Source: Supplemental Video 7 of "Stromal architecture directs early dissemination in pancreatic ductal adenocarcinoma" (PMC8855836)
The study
The authors use mouse and human pancreatic tissue, live tumour slices and engineered microtissues to study how carcinoma cells in duct-like epithelium interact with surrounding fibrous collagen.

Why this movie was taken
It is part of the description of the in vitro microtissue system. Matrigel droplets made in a microfluidic device are coated with primary mouse carcinoma cells from KPCT tumours (Kras G12D; p53 R172H; Pdx-1-Cre; tdTomato reporter), cultured in microwells, then embedded in a collagen matrix. This one is filmed at day 3 (apparently counted from embedding); no drug treatment is mentioned. Combined multiphoton and second harmonic generation imaging, single panel: carcinoma cells red, fibrillar collagen cyan (label-free). A white/grey signal is also visible; the caption does not say what it reports. One frame every 20 min for 8 h (25 frames). No scale bar or clock is printed.

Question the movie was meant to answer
How do the carcinoma cells of a collagen-embedded microtissue behave over several hours at day 3, and how are they arranged relative to the surrounding collagen?

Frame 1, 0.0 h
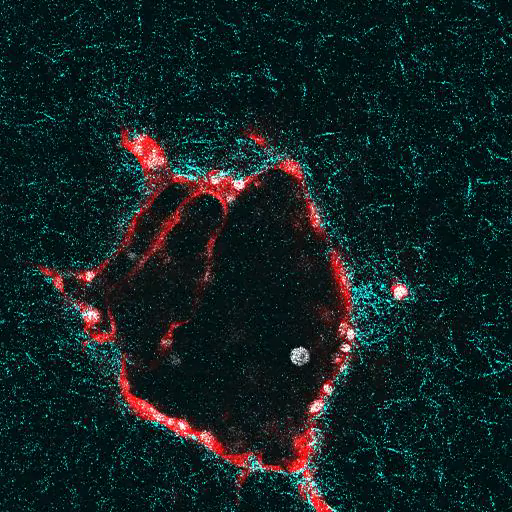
KPCT carcinoma cells, marked by tdTomato, form a thin epithelial layer at the boundary of two matrices, a Matrigel core and a surrounding fibrillar collagen gel. The core is dark because Matrigel, mostly laminin and network-forming collagen IV, gives essentially no second harmonic signal, whereas collagen fibrils do. The layout loosely mimics a duct facing stroma, although the "lumen" here begins as gel. Carcinoma cells generally grip collagen through integrins and pull with actomyosin, so the movie can test whether they stay in the sheet, invade, or reorganise the fibres.

By day 3 the layer is already shaped by that contact. It is mostly continuous and flattened, but multicellular-looking extensions leave it at its corners and enter the collagen. Collagen signal is stronger against much of the layer and around the bases of extensions than in the sparse distant gel, probably from earlier traction, though deposition or embedding could contribute. Cell strands also cross the core, either infolded sheet or cells that have entered the Matrigel. One rounded tdTomato-positive cell lies alone in the collagen beside a dense fibre patch; its route there is unknown. A round tdTomato-poor body in the core may be a dead or shed cell. The unspecified white signal, concentrated in rounded spots within cells, could mark nuclei or autofluorescent material.

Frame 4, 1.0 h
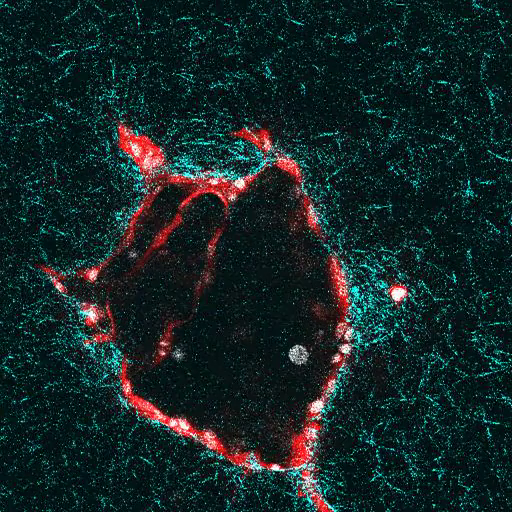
The sheet holds its shape over this hour while its outgrowths stay active in the collagen. The clearest change there is in the smaller extension at the upper corner, where the tdTomato-positive portion becomes larger and sends a pointed tip sideways, toward the neighbouring thick extension. Protrusion along fibres probably drives this, though cell body moving into the optical section would look similar. Between the two extensions, collagen fibres bow from one base to the other and stand out more clearly, as expected if both groups pull on a shared patch of matrix; the distant fibres also differ between frames, so a focal shift may contribute. Below them, the bulging cells of the layer flatten against this collagen.

A carcinoma cell in a core strand appears to divide. Its white signal forms a sharp bar across the strand at 0.3-0.7 h, then splits by 1.0 h into two parallel bars spaced along the strand. A metaphase plate entering anaphase would look just like this, so the white signal probably marks DNA. The lone cell stays rounded and essentially in place, so it is not migrating now.

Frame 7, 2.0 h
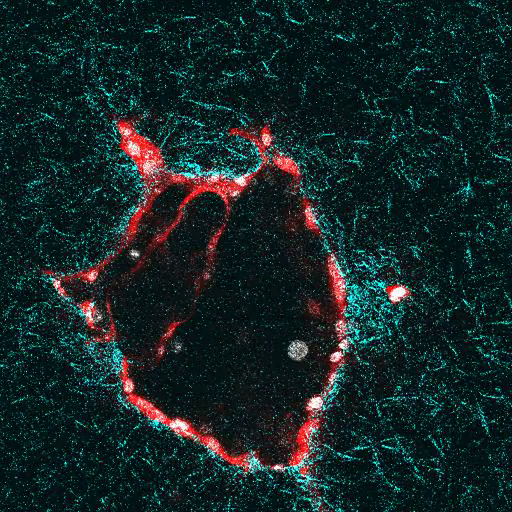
The core-strand cell completes chromosome separation. Its two white spots, already apart at 1.0 h, are about twice as far apart at 2.0 h and lose their compact, bar-like form, one in each half of the strand. This fits daughter nuclei decondensing after anaphase, and strongly favours a DNA marker.

The sheet itself stays anchored while its outgrowths change at different rates. The long strand at the lower corner steadily loses tdTomato over the hour, leaving a faint trace among the collagen, and the left-corner spike shortens and dims. Cells have either withdrawn or moved out of the optical section; one plane cannot separate these. Several white spots now resolve in a row along the thick extension, supporting a multicellular strand. Collagen stays dense against the layer between the upper extensions, and a further arc of fibres comes into view outside the earlier bowed ones by 2.0 h. Growing tension between the extensions could align them, or the section has moved onto fibres already bowed.

Where rounded cells crowded beside the dense fibre patch, they now sit nearly in single file, probably by local rearrangement. The lone cell becomes angular with short points, suggesting it is probing the matrix without migrating.

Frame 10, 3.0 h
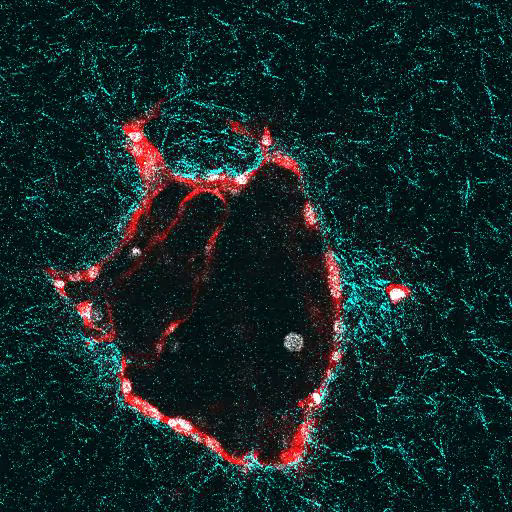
The thick extension redirects its front. Its blunt tip gives way after the first 20 min to a thin tdTomato-positive process, which by 3.0 h points sideways toward the smaller extension, along the outermost arc of collagen. The outermost nucleus shifts by about one nuclear width to the base of the new process and brightens, while the next one and the extension's base stay in place. One leading cell has therefore probably turned and re-extended along fibres, without the whole strand advancing. The smaller extension's side branch still points back toward it but is fainter and looks interrupted, possibly leaving the section.

Between them, collagen keeps the nested arcs already present at 2.0 h. Two groups pulling on shared matrix could align fibres this way, and aligned fibres could in turn steer the protrusion.

Further down the flank, a second cell appears to enter mitosis. Its large round nucleus shrinks and condenses by 2.7 h, and at 3.0 h is a short bright bar across the layer, as a metaphase plate would be. A small rounded knob of tdTomato appears on its core side, perhaps a bleb from the rounding cell. Beside the dense patch the layer sits slightly further inward while the lone cell stays put, hinting at local contraction or a shifted section. The lower strand has left this plane.

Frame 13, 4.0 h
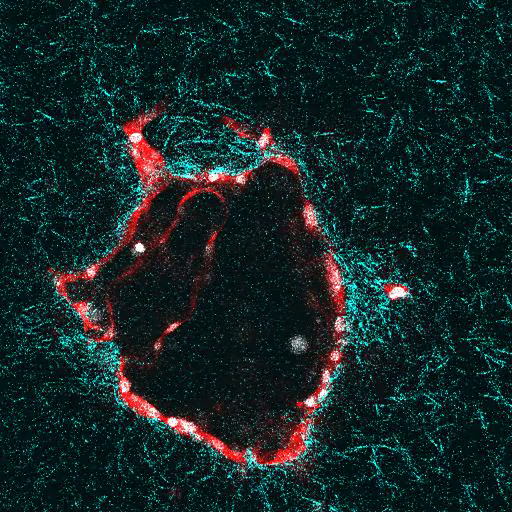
The mitotic cell low on the flank separates its chromosomes. Its bright bar splits by 3.3 h into two compact spots along the layer, which lie slightly farther apart by 4.0 h and remain distinct. Division within the plane of the layer adds a cell to the sheet rather than sending one into the collagen.

The layer also becomes more continuous in this plane. Near the bottom tip, tdTomato-positive cytoplasm spreads across much of a thin stretch, though the collagen-filled notch beside it stays open, and at the left corner two separated cell groups become joined. Cells probably spread along the Matrigel-collagen boundary to restore contact, although cells entering the section could also fill these gaps.

The smaller extension does the opposite at its base. Its cell body becomes compact while its stalk to the layer thins and is nearly lost from this plane, with collagen showing between them. Its side branch, now more continuous with that body, reaches slightly further along the fibres. This could be early detachment or a stalk tilting out of view. The nested collagen arcs persist, making a brief focal artefact less likely but not proving active pulling.

Beside the dense patch the layer shifts back outward, weakening the earlier hint of contraction. The lone cell elongates and extends a point toward it without migrating.

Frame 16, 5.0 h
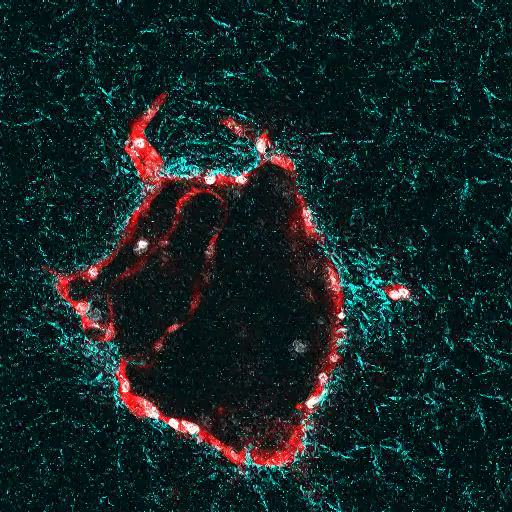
A cell of the flank beside the dense fibre patch appears to divide. Its round nucleus condenses by 4.3 h, forms a short bright bar across the layer at 4.7 h, and by 5.0 h has become two spots spaced along the layer. This is the third such sequence in the movie and again keeps both products in the sheet, here next to collagen that is already dense.

The thick extension strengthens its leading process. A faint tdTomato tip lengthens over the first 40 min, then fills in and thickens, ending angled more outward than toward its neighbour, while the base stays anchored. Cytoplasm is probably flowing into a protrusion stabilised by adhesion, although better alignment with the optical section would look similar. The leading nucleus does not follow it outward, so the strand has not advanced as a group.

The smaller extension's body stays close to the layer and its side branch gains little length, so the detachment suggested earlier has not progressed. Collagen remains densest directly against the layer between them; the arcs look more broken, but image texture changes too, so this need not be relaxation.

On the flank beyond the smaller extension, tdTomato bridges a gap in the layer. Diffuse signal also grows on its core side, and similarly at the bottom tip, which suggests the section grazes a curved sheet and weakens the earlier repair reading. The lone cell stays elongated and does not migrate.

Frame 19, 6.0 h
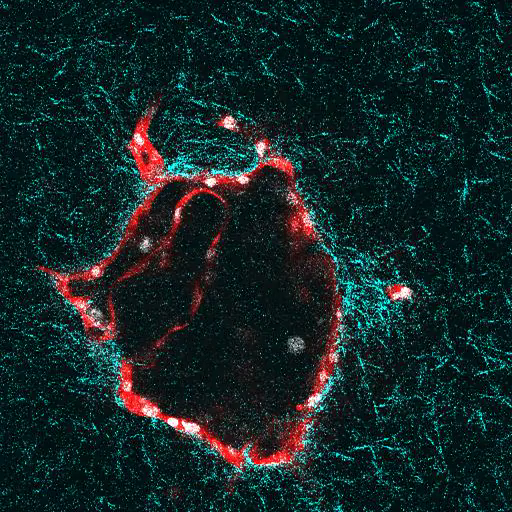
The smaller extension is resolving into at least two cells in a row. In its side branch, a nucleus sharpens from 5.3 h into a compact, round body just behind the tip, while the original nucleus stays near the layer. The branch is therefore probably a leading cell whose nucleus has moved forward, rather than only a process from the basal cell as I had read it. The nucleus could also have risen into the section. The tip barely advances, and tdTomato fades between the two bodies, through a thin connection or one leaving the plane.

The thick extension's leading process, which had filled in by 5.0 h, thins and fades steadily while its base stays anchored. Its reinforcement was therefore temporary, or it is tilting away. The left-corner spike becomes stronger and slightly longer.

Beside the dense patch, the two nuclei from the recent division stay apart through 5.7 h and then fade, as tdTomato in that part of the layer also weakens. That stretch is probably thinning or leaving the section. Curved collagen persists between the extensions, consistent with sustained tension. At the bottom tip the collagen-filled notch stays open while cytoplasm remains spread beside it. The lone cell stays elongated, about one and a half times longer than wide, without migrating.

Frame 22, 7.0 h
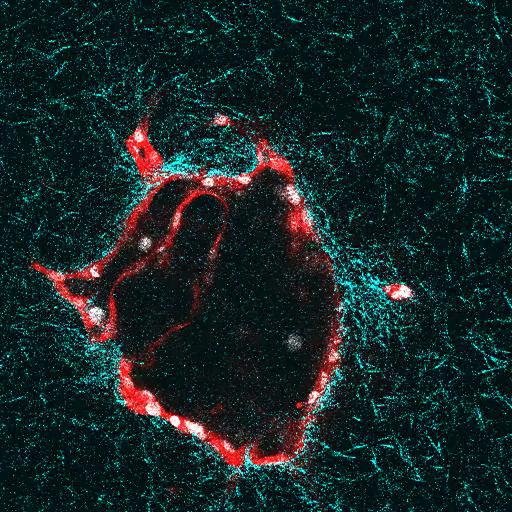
The leading cell of the smaller extension is now moving its body along the collagen, while the cell behind it stays with the sheet. Its nucleus advances by roughly half its own width, following the curved fibres toward the thick extension, more than the slow drift of the nearby gel can explain. The tdTomato tip gains little, so the nucleus is closing on the front rather than the front racing ahead. In other tumour organoids, leader cells also protrude along aligned collagen [PMC10760762]. The cell looks smaller in this plane. The basal nucleus does not follow; from 6.7 h it dims and sits lower, as tdTomato there merges into a peak of the layer. Only faint tdTomato spans the widening gap, so the two cells may be linked by a stretched connection outside the section, or may be separating.

The thick extension's process keeps fading over an anchored base, whereas the left-corner spike thickens and lengthens slightly, probably as a more stable protrusion. The lone cell does not migrate but tapers toward the dense patch, where collagen now reaches its point, consistent with local adhesion and pulling. The collagen-filled notch at the bottom tip persists, so the sheet has not closed there.

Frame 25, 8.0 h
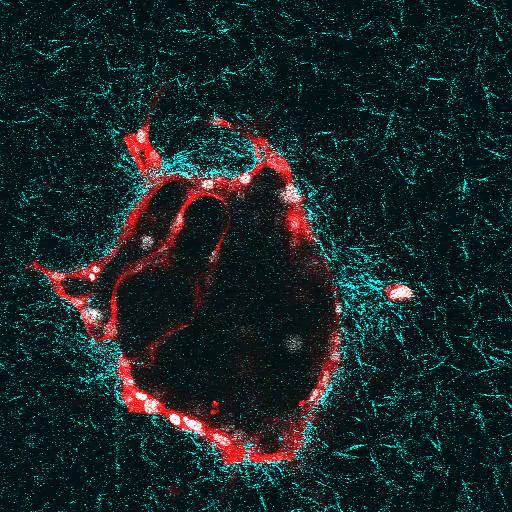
A carcinoma cell in the layer near the left corner appears to divide. Its nucleus condenses into a short bar by 7.3 h, splits by 7.7 h into two compact spots lying across the bar's axis, and leaves them slightly farther apart at 8.0 h. That order and pace fit metaphase followed by chromosome separation, as in the three earlier divisions. Proliferation therefore continues in this microtissue while its outgrowths remodel, although cytokinesis is not resolved here.

The smaller extension's leading cell elongates along the collagen, and tdTomato again spans the gap to the layer. This weakens the separation I suggested at 7.0 h: the cell probably stays tethered and invades as part of a strand. Its nucleus moves a little further forward and fades, so it has probably tilted out of the section. Curved collagen still fills the pocket below, but the outermost arc fades, from relaxation or a shifted section, so sustained tension is less clear than before.

The left-corner spike keeps the length and strength it reached by 7.0 h, which supports a stable protrusion. The lone cell stays in place and remains clearly elongated, having lengthened over the movie from nearly round. Across the eight hours the sheet remains anchored while its outgrowths remodel.

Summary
KPCT carcinoma cells form a tdTomato-positive epithelial sheet between a Matrigel core, which gives little second harmonic signal, and fibrillar collagen. Integrin-actomyosin traction on collagen, known from other work, probably underlies much of what follows. The sheet stayed anchored for 8 h while its outgrowths remodelled and its cells divided. The white signal behaves as a DNA marker: four nuclei condensed to a bar and split in two, in a core strand (0.3-1.0 h, two separate nuclei by 2.0 h), low on the flank (3.0-3.3 h), beside the dense fibre patch (4.7-5.0 h) and near the left corner (7.3-7.7 h). From 1.0 h the smaller extension sent a branch toward the thick one. A nucleus sharpened in that branch from 5.3 h and moved forward by about one nuclear width by 8.0 h, when tdTomato again joined the branch to the sheet, favouring a tethered strand. The thick extension kept its base; its leading nucleus and process turned by 3.0 h, and the process filled in by 5.0 h, then faded. The left-corner spike shortened by 2.0 h and regrew from about 5 to 7 h. The lower strand left the plane by about 2.7 h. Collagen bowed between the upper extensions from 1.0 h, with nested arcs by 2.0 h, the outermost fading after 7.0 h. Fading and gap closure remain ambiguous in a single plane.

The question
Partly answered. At day 3 most carcinoma cells sit in a thin, largely continuous layer whose outer face meets collagen giving roughly one and a half times the signal of the distant gel; a few extensions enter that collagen, and cell strands cross the core (0.0 and 8.0 h). The paper's day 0 microtissue, by contrast, keeps a smooth, nearly round ring of cells without such strands. Over hours the layer largely keeps its place and proliferates, while extensions protrude, turn and withdraw or leave the plane, with no sustained mass invasion. The smaller extension appears to follow curved fibres (4.0-8.0 h), as leader cells do in other tumour organoids [PMC10760762]. The lone cell elongates from nearly round to about one and a half times longer than wide without migrating; its exit from the sheet, if it came from there, predates the movie. One microtissue in one plane, with no perturbation, cannot show whether cells pull fibres into place or follow existing ones.

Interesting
1. Collagen arcs fill the pocket between the two upper extensions, and the smaller one grows along them. Two groups may share tension that guides invasion. Alignment is fairly clear; cause is uncertain. Laser-cut one extension, or inhibit myosin, and measure fibre recoil and branch direction in image stacks.

2. The microtissue's outline in this plane shrinks by about 7% in area. The flank beside the dense patch and the bottom tip end further inward than at 0.0 h, most of that by 3.0 h, while the surrounding gel drifts slowly and by less. Fibres on the dense-patch side also drift toward the tissue slightly more than those on the opposite side. Slow contraction could do this, although a section through a curved, shifting sheet could too; confidence is low. Track the whole surface and embedded beads in three dimensions, with and without blebbistatin.

3. Four apparent divisions occur in 8 h, three in the sheet and one in a strand within the core, and none is seen in the outgrowths. In three of them the products separate along the layer or strand. Division is well supported; with so few events, any difference between sheet and invading cells is a guess. Use a histone reporter and EdU in image stacks, mapping divisions against position and local collagen density.

